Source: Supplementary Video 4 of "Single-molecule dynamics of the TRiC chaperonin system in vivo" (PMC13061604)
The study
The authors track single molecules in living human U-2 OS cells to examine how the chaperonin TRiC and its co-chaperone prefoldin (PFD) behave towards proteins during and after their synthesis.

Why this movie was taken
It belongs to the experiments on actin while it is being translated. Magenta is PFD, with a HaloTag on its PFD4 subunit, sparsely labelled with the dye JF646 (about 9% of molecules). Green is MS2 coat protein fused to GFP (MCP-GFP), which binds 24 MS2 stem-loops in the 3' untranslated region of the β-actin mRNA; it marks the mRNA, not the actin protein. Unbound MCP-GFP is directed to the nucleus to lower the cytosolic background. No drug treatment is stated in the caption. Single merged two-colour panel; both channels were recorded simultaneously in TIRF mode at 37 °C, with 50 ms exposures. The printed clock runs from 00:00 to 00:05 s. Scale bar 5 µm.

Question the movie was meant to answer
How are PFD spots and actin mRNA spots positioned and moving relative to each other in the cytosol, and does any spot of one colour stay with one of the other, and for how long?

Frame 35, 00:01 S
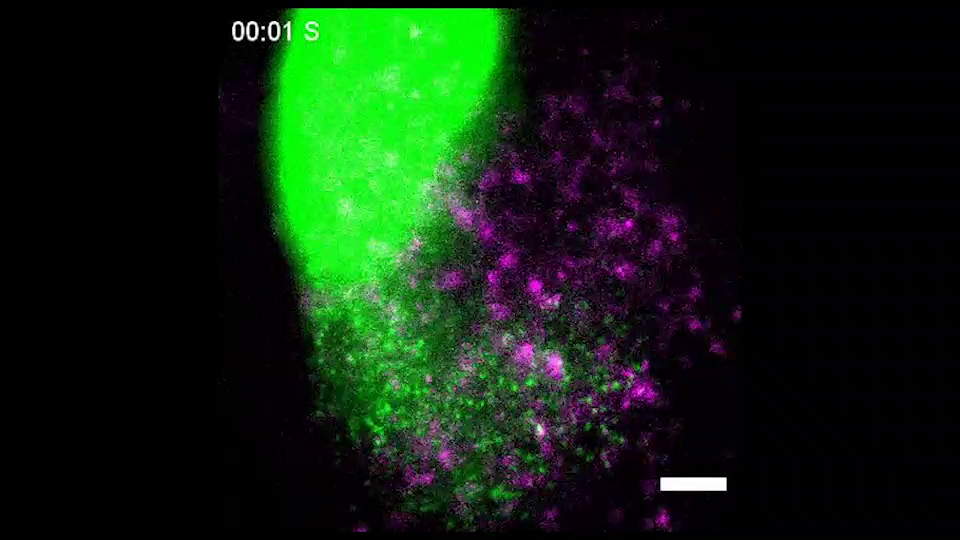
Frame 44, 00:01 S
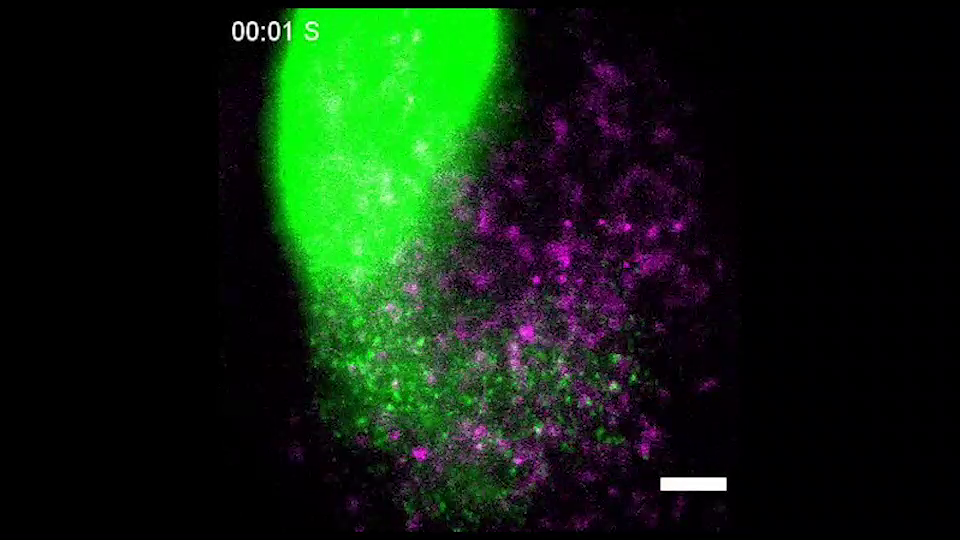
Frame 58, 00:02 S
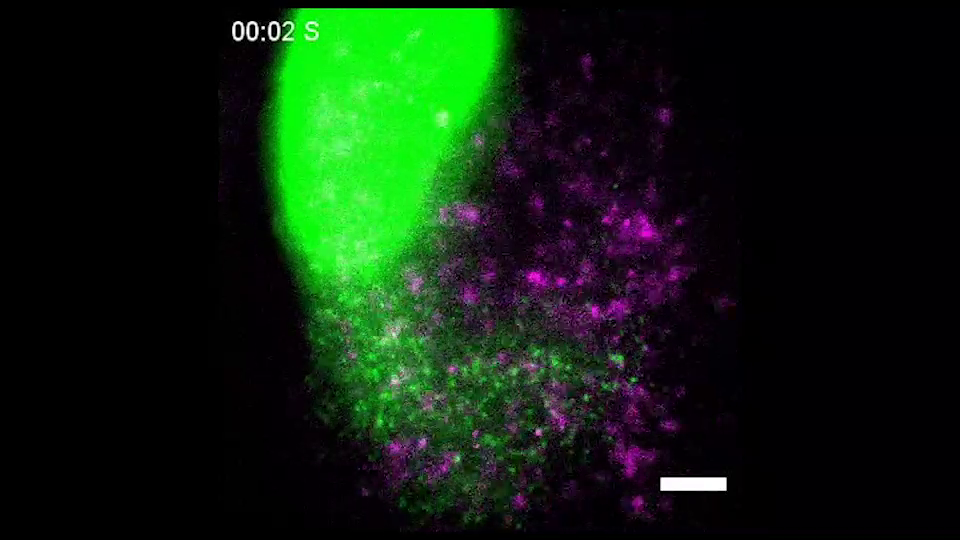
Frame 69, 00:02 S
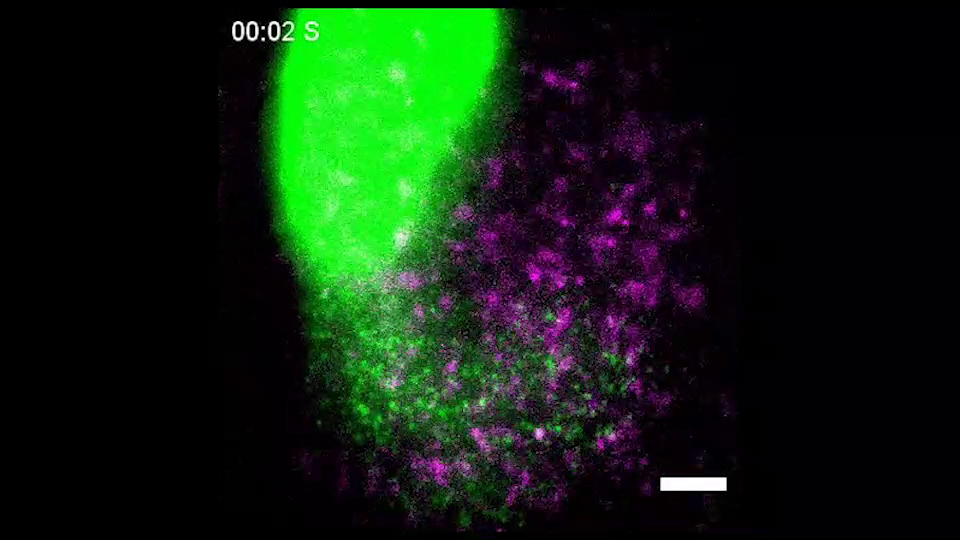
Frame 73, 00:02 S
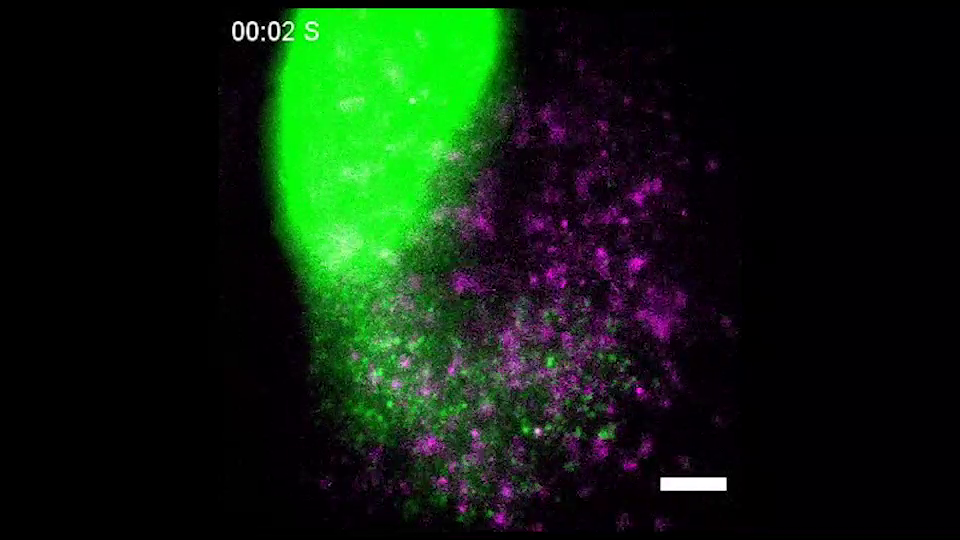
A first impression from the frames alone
In the longest visit, PFD arrives before the mRNA signal and remains after it. Frames: PFD is already stopped when the mRNA signal rises around frames 33-35. The two then stay together as a compact spot. The mRNA signal drops out briefly near frames 86-90, returns, and is finally lost while PFD stays. Known: if PFD were held only by nascent actin on that mRNA, it should normally arrive on and leave from a visible mRNA. Inference: the order suits a slow site that holds PFD independently and that an mRNA visits. Alternatively, a long polysome may hold PFD near the glass while the 3' UTR label moves in and out of the TIRF layer. A third possibility is that PFD keeps a finished actin chain at a slow site after the mRNA leaves. Shared wandering supports a link during the overlap, but does not show which partner is the anchor.

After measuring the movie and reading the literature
Prefoldin nears, joins and leaves actin mRNA
In one of one long visits followed here, a slow prefoldin molecule closes on a visible actin mRNA, travels with it for two seconds, loses and briefly regains it, and ends about a micrometre away; the paper already shows the main visit.

What cannot be tested comes first. The film has no nascent-chain label, no depth information and no puromycin control, so cause is open. Everything below rests on one event in one cell.

Prefoldin (PFD) holds actin while it is made. The first reader proposed that in the longest visit PFD was parked, an mRNA came and went, and PFD stayed.

The visit is real. PFD and mRNA stay within 0.5 µm for 42 exposures, 2.1 s, at a mean 0.09 µm, with step correlations near 0.8 against about zero for seven other mRNAs. Displaced maps never exceed 20 exposures. The mRNA signal drops out at frames 85-89 and returns beside PFD, in a way matched by none of 37 displaced positions.

The order is only partly as described. The PFD track starts before and outlasts the green track. But PFD is about 0.6 µm from the meeting point beforehand, green is already visible in frames 29-31, and the two close from 1.17 to 0.28 µm. At the end PFD is about 1 µm away while a green spot lies at the old place until the film stops; whether it is the same mRNA is unknown. A fixed anchor for PFD is therefore unlikely. PFD is nearly as slow alone as together, so something restrains it when no labelled mRNA is on it.

Evidence against my reading: in this film green disappears before PFD in 4 of 4 uncensored visits, against 52 of 115 chance overlaps. That small excess favours the first reader's order, or simply a label that fades or leaves focus. Green before contact is also no nearer than chance. In TRiC with actin mRNA and PFD with ribosomes, chaperone-first visits are the minority, 2 of 9 and 7 of 33.

The paper contains this. Extended Data Fig. 4e appears by eye to be the same event: 2.1 s, partners apart and visible at -0.10 s, PFD without overlapping green at 2.20 s. Fig. 1j gives a mean PFD visit of 2.14 s on full-length actin. Text and Extended Data Fig. 8 describe chaperones lingering near a client between contacts, with off states of 0.5-2 s and up to about 1.5 µm measured for TRiC. Extended Data Fig. 5 gives lifetimes but no order.

What is left is a second contact and a separation added to a published example. Nothing general about arrival order follows.

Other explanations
(1) A slow site holds PFD and an mRNA visits it (first reader). FOR: PFD slow without visible green; green ends first in 4 of 4 visits. AGAINST: PFD shifts about 0.6 µm before and 1 µm after, while green is at the meeting place in frames 15-23 and 106-126. A fixed point is unlikely; a zone about 1 µm wide is not excluded, and is what the paper proposes. Fixed point about 8%.
(2) PFD stays on one polysome while the 3' UTR label leaves the TIRF layer or falls below detection. FOR: green dims at frames 23-28 and 85-89; green ends first in 4 of 4. AGAINST: mRNA-to-chain distance is about 70 nm, yet PFD and the last visible green are 0.8-1.5 µm apart, if that green is the same mRNA. About 18%, more for the short gap.
(3) PFD carries a finished actin chain away. Nascent chain not labelled: untestable. About 5%.
(4) Chance overlap, drift or bleed-through for the 2.1 s visit: rejected. Below 2%.
(5) Several PFD molecules in turn: spot signal steady at 64, 77, 74, but larger blobs pass in frames 13-31, so the earliest part may be another molecule.

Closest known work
PMC13061604 (opened, source): nearest; same event and behaviour. Left as new: only the continuation of this one example outside the 2.1 s shown. PMC4764586 (opened in part): MS2-tagged β-actin mRNA co-moving with ribosomes, slow and corralled; no chaperone. PMC11725819 (opened in part): Trigger factor in live E. coli, transient binding and rebinding; other chaperone and organism, no mRNA label. PMC9452904 (search entry only, not opened): FCS of trigger factor with ribosomes.

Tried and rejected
Drift, crosstalk (17), repeated frames (4) and chance overlap (18, 27, 33) rejected for the main visit. Against my reading: green ends first in 4 of 4 visits, null 52 of 115 (37); green before contact no closer than chance (33). Order as a general rule: not found in Videos 2 and 3, where the target is usually tracked first (26, 34), but in the main movie PFD precedes in 5 of 5. Only tracks over 0.5 s are counted, so fast free chaperones are missed and order is biased by track length. Scale-bar detection failed for Video 2; a check used an assumed 13 px per µm. Not possible here: raw channels, axial position, nascent-chain label, puromycin movie.

